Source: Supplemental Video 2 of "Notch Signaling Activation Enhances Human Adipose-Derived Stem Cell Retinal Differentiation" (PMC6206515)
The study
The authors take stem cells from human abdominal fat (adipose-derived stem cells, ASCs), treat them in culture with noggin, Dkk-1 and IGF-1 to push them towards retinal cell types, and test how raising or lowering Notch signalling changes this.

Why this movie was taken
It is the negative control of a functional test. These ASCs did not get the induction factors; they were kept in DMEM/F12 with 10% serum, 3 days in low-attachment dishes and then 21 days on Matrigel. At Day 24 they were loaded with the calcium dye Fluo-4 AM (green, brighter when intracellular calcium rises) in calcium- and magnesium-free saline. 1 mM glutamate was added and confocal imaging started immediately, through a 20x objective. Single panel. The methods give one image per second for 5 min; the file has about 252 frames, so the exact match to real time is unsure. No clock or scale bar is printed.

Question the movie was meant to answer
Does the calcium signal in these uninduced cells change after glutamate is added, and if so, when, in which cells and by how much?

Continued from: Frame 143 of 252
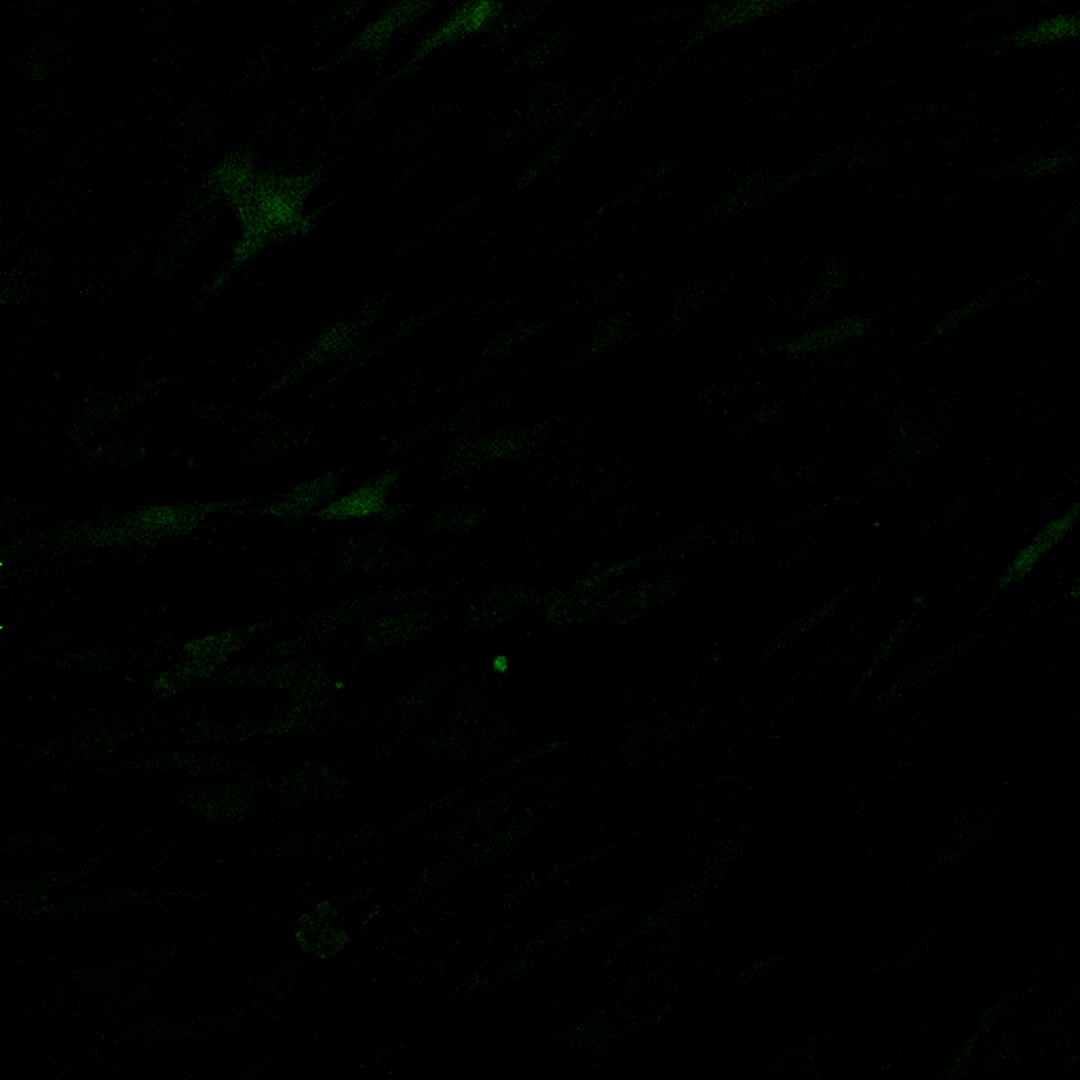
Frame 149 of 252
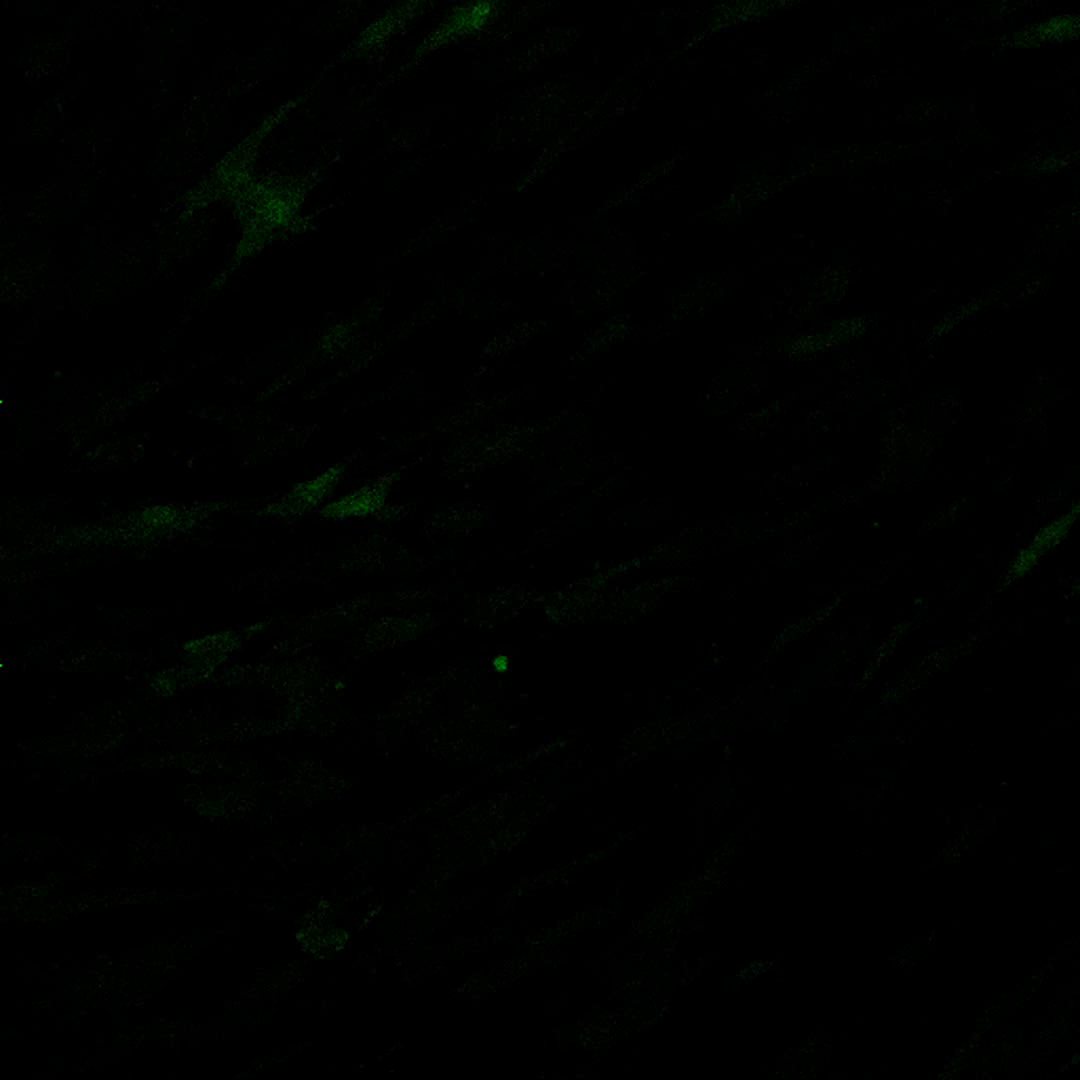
Both newly recruited stromal cells complete their calcium rises, and the patch at the polygonal cell's corner now looks like a neighbour. From frame 144, Fluo-4 spreads into one process to the left and another toward the upper border, which fills at about 146–148. This outlines an elongated cell aligned with the surrounding layer. A late-filling lobe is therefore less likely, though the two bodies still merge in the image.

This rise starts beside the polygonal cell and travels outward over several seconds, consistent with a trigger entering at the contact and store release renewing it along the processes. Locally released ATP could do the same. The cell beside the small compact one brightens to its peak by about 149, with a narrow dark seam between them and a lit process running back toward the left-edge cell's tip. Two cells now filled from the side facing an active neighbour strengthen the case for local recruitment, but the long delays still allow independent responses.

An isolated small cell near the lower border, right of centre, behaves differently: it has brightened gradually over some fifteen frames with no visible wave, as slow, weak release or a slow leak would produce. The polygonal cell and the cell below it are dimmer than at 143, consistent with slow clearance.

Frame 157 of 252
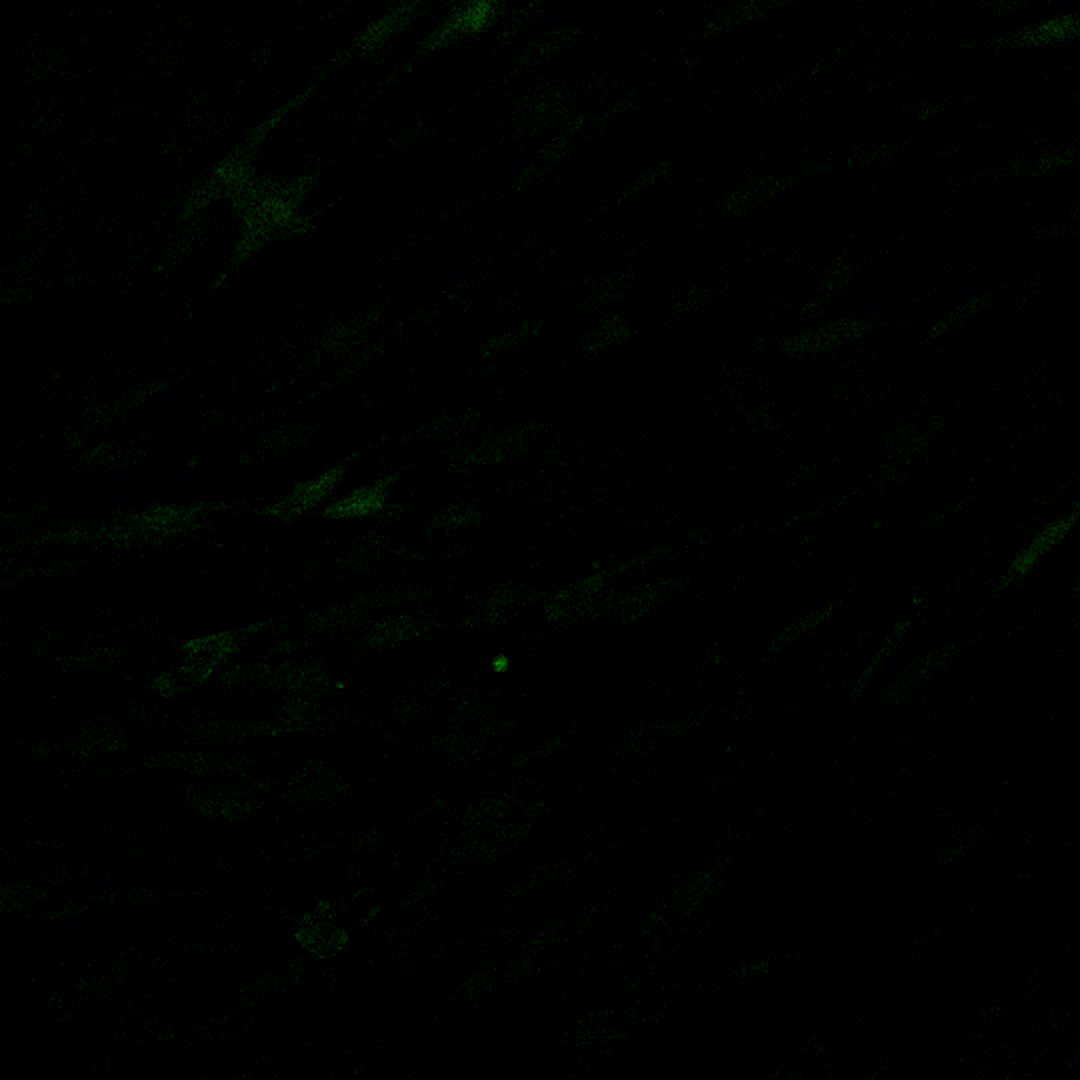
Calcium is now being cleared in most responding stromal cells. In the polygonal cell, Fluo-4 above rest falls by about a third between 149 and 157, and by the same fraction over the putative nucleus and the surrounding cytoplasm. The compact peak in the left-edge cell also fades, and the small paired cells lose about a fifth. A nucleus has little calcium clearance of its own, so a fall in step with the cytoplasm fits calcium leaving through the pores as pumps in the reticulum and plasma membrane lower the cytosol; other cells also show closely matched nuclear and cytosolic calcium (PMC8467696).

The compact bright body and the large rounded cell change little over the same frames, which favours real clearance over bleaching alone, though dye held in compartments could bleach differently.

The polygonal cell's upper-left neighbour largely keeps its signal, and its process now reads as a nearly continuous strand toward the active cells at the upper border. It may therefore touch those cells too, although its rise began beside the polygonal cell. The slow cell near the lower border is still edging upward; otherwise no cell joins, and no responder fires a second spike.

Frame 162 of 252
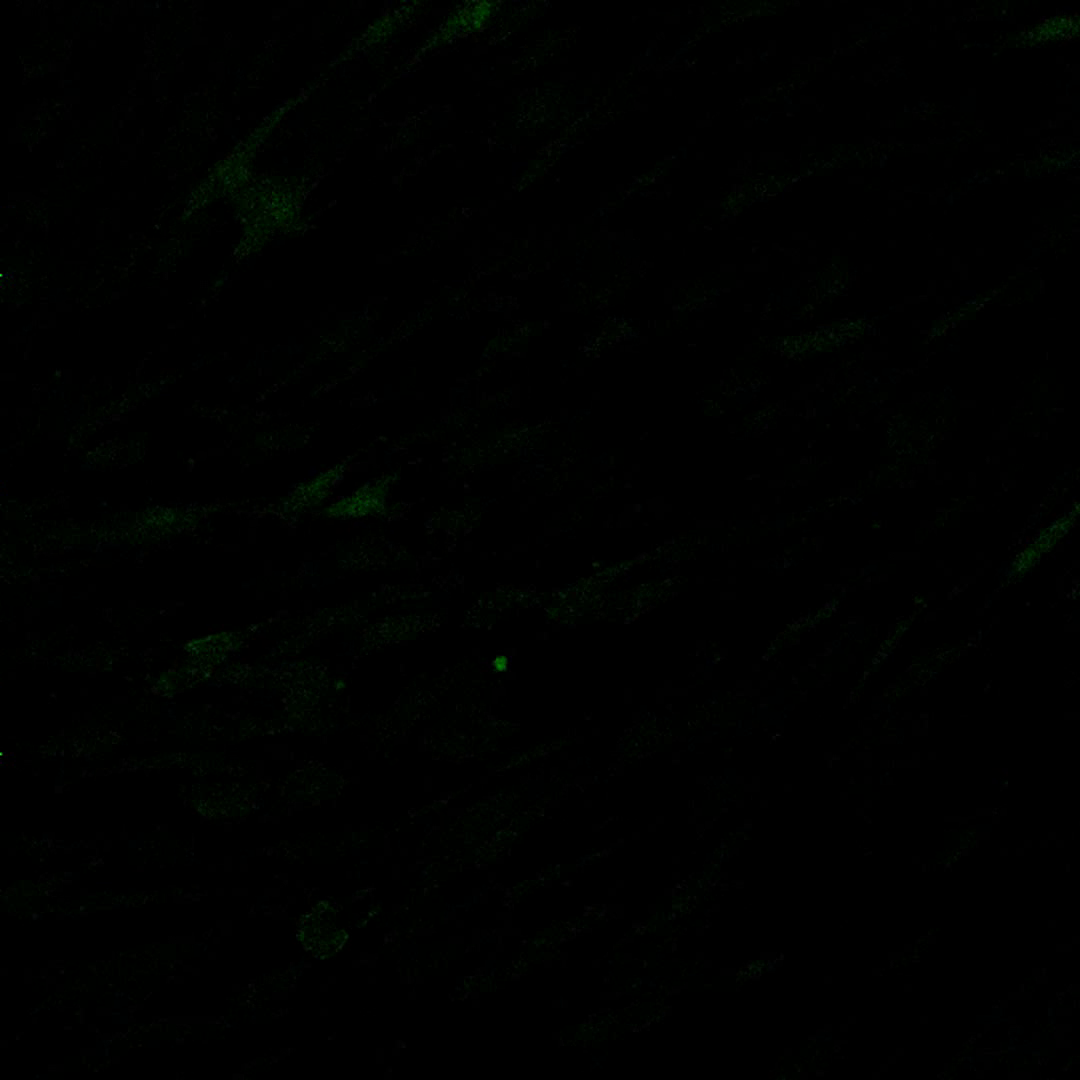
The responding stromal cells keep clearing calcium slowly, and no further cell clearly joins or fires again. Fluo-4 fades along the thin ends of the left-edge cell, leaving mainly its thicker middle visible. In the polygonal cell the cytoplasm and putative nucleus go on falling together, to about a quarter of the cell's peak rise by 162; the nucleus still stands out because it started brighter.

Two late responders, the right-edge cell and the polygonal cell's upper-left neighbour, hold most of their signal. The very first responder, at the upper right edge, also keeps more than half of its rise after some seventy frames, whereas the upper left corner cell, which joined only a few frames after it, is almost back to rest. Onset order therefore does not set how long a cell stays active; each cell probably runs on its own balance of IP3, store content and pumping.

Quiet cells and the compact bright body stay level over these frames, so bleaching adds little to the decline.

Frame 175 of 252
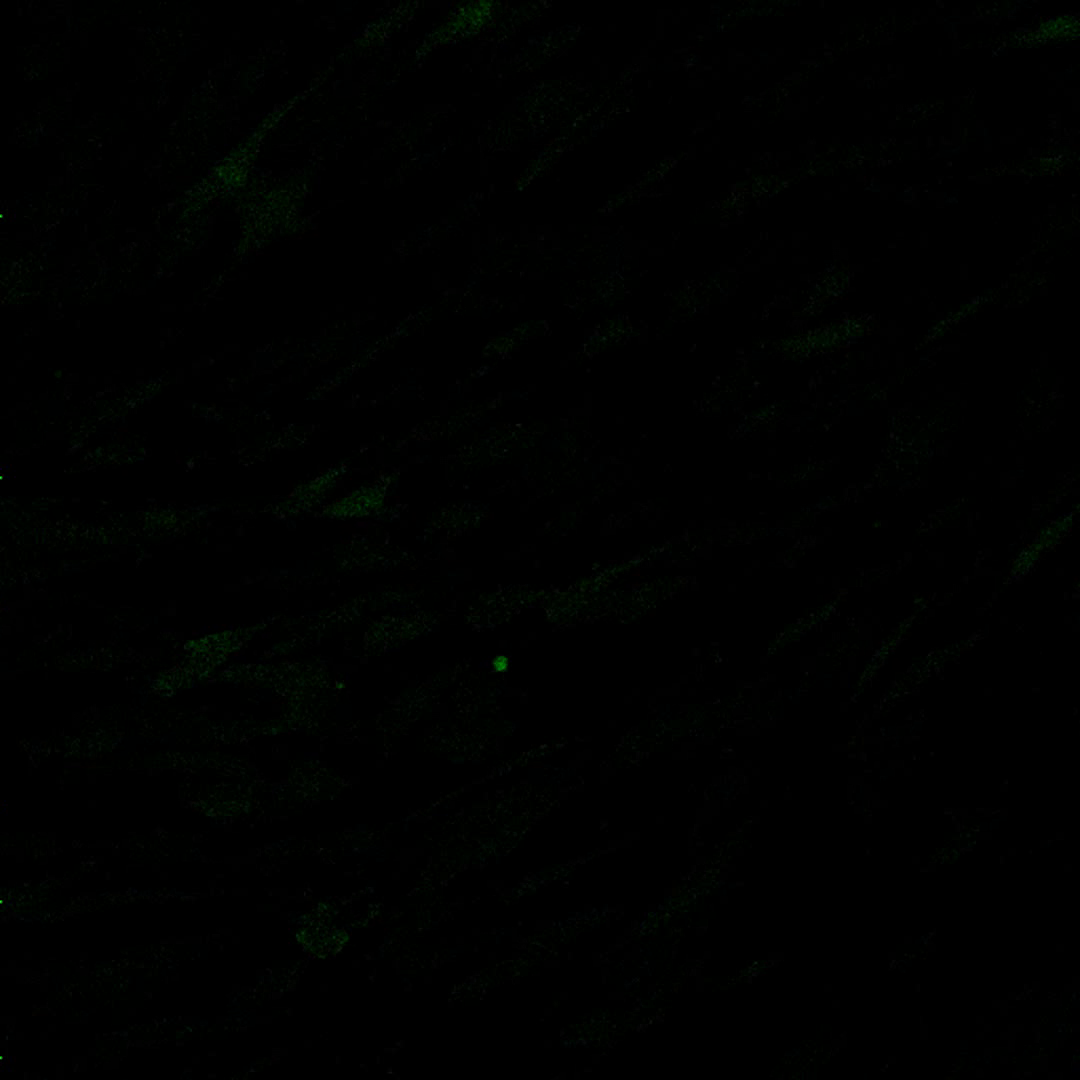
Calcium clearance has gone further in most responders. In the polygonal stromal cell, Fluo-4 over the putative nucleus sinks toward the level of the surrounding body by about frames 173–175, and the lower arm is nearly lost; about a seventh of the whole-cell rise remains. The nucleus and cytoplasm have come down together, as expected if pumps lower the cytosol and the nucleus empties through its pores. The left-edge cell fades almost into its surroundings. The small paired cells lose nearly half of what they had left at 162, and the right-edge cell almost as much, while the cell below the polygonal one and the first lower right responder are practically at rest.

The polygonal cell's upper-left neighbour, which responded over forty frames later, keeps its signal, and a compact peak, perhaps its own nucleus, stands out. The two cells' separate time courses strengthen the view that they are distinct. Two cells at the right edge, including the first responder, still hold about half of their rise.

Quiet mid-field cells and the large rounded cell change little, so bleaching alone is an unlikely explanation. No new cell clearly responds and none fires again, consistent with single, slowly ending store releases.

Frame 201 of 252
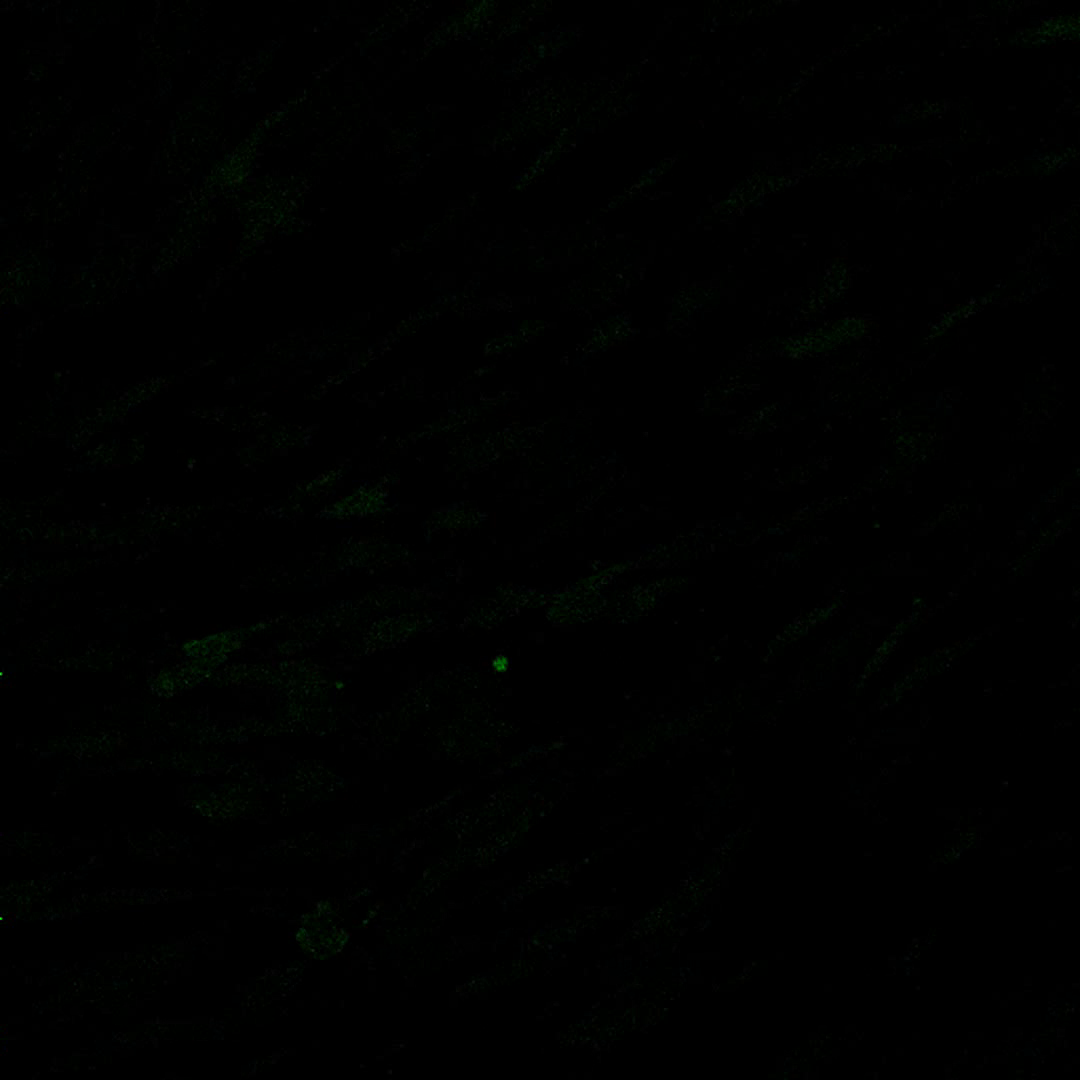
Most responding stromal cells are now back at or close to rest, as calcium removal by pumps in the reticulum and plasma membrane outpaces what release remains. The polygonal cell's upper-left neighbour finally gives up its plateau: its Fluo-4 fades gradually, the compact peak flattens, and about half of its rise is left at 201, while the polygonal cell retains only about a twentieth. Most responders at the upper border dim strongly too, while the large rounded cell and quiet mid-field spindle cells change little, so bleaching alone still fits poorly.

The right-edge cell, which joined only around 133, fades markedly by about 184 and is at rest by 201. The small compact cell still looks bright, but it was visible before its rise and is now almost back to that starting level, so what remains mostly reflects dye content or thickness. Genuinely prolonged signals persist in the very first responder at the upper right edge and in the cell below it on that edge, each still at about a third of its rise, and in the slow cell near the lower border. Duration thus varies from cell to cell and is not set by onset order. No cell clearly joins or fires again.

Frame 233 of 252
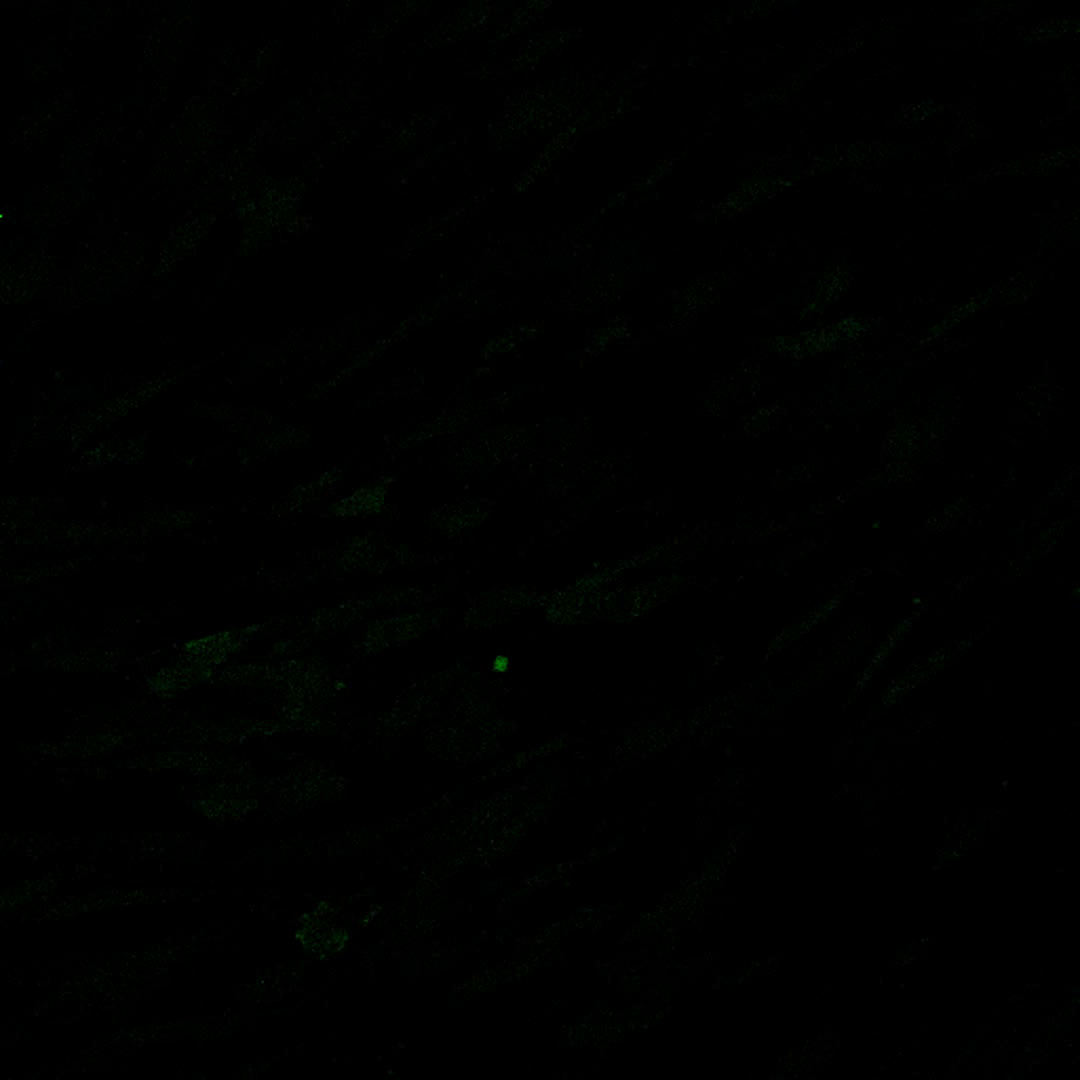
The responding stromal cells have mostly completed their return to rest, and none fires a second spike. The polygonal cell's upper-left neighbour loses most of its remaining Fluo-4 signal between about frames 206 and 222 and keeps only a trace at 233. The first responder, at the upper right edge, declines even more slowly, from about a third of its rise at 201 to a few percent by 233, roughly 140 frames after it began. A cell a little lower on that edge and the small, slow cell near the lower border are the last still measurably above rest.

The polygonal cell keeps a faint, level haze close to what it had before its rise, and the small compact cell is again as bright as it was at the start. Both therefore show resting dye rather than a lasting calcium signal. The large rounded cell and quiet spindle cells hold steady, so the fading elsewhere is mainly clearance.

The lack of repeat spikes fits stores left partly empty, since calcium pumped out of the cell cannot readily be replaced in this saline. Receptor desensitisation would look the same.

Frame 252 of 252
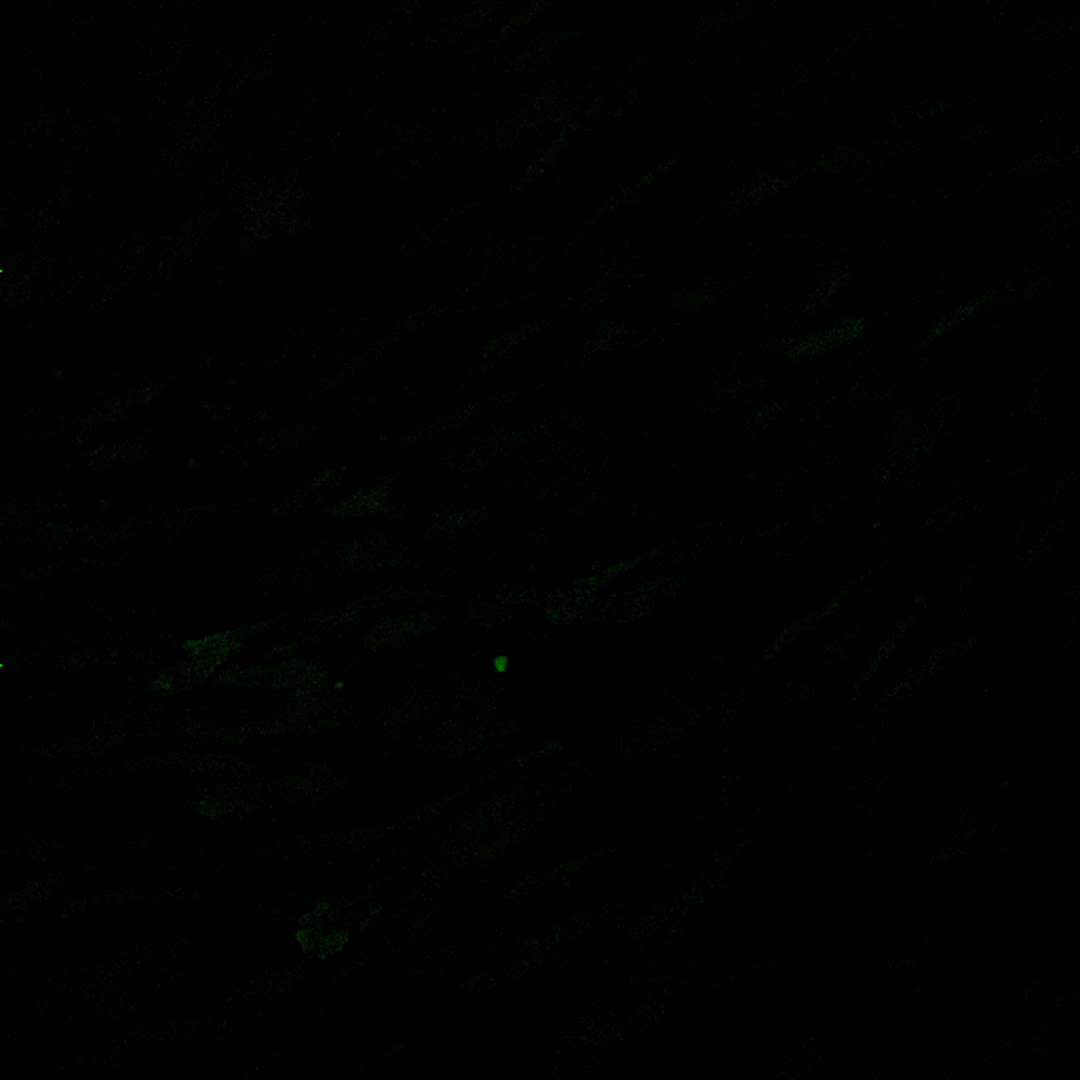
The stromal cells end the recording at or very near rest, with no new responder and no second spike. The small compact cell shows the same Fluo-4 signal as before its rise, and the polygonal cell only its faint resting haze. Slight elevation is left only in the slow cell near the lower border and perhaps one cell at the right edge. The spindle cells that were bright from the start persist, so their signal probably reflects dye content or thickness.

Overall, uninduced cells were not silent: about twenty of the many in view each produced one prolonged rise, beginning some 89–142 frames after recording started, most of them between 89 and 108. These late, staggered onsets and travelling rises differ from the prompt, shared response expected of widespread fast glutamate receptors. They fit store release that each cell starts after its own delay, whether triggered by glutamate, by neighbours or spontaneously. A pre-glutamate baseline and saline-only addition would separate these; metabotropic-receptor and store blockers would test the mechanism.

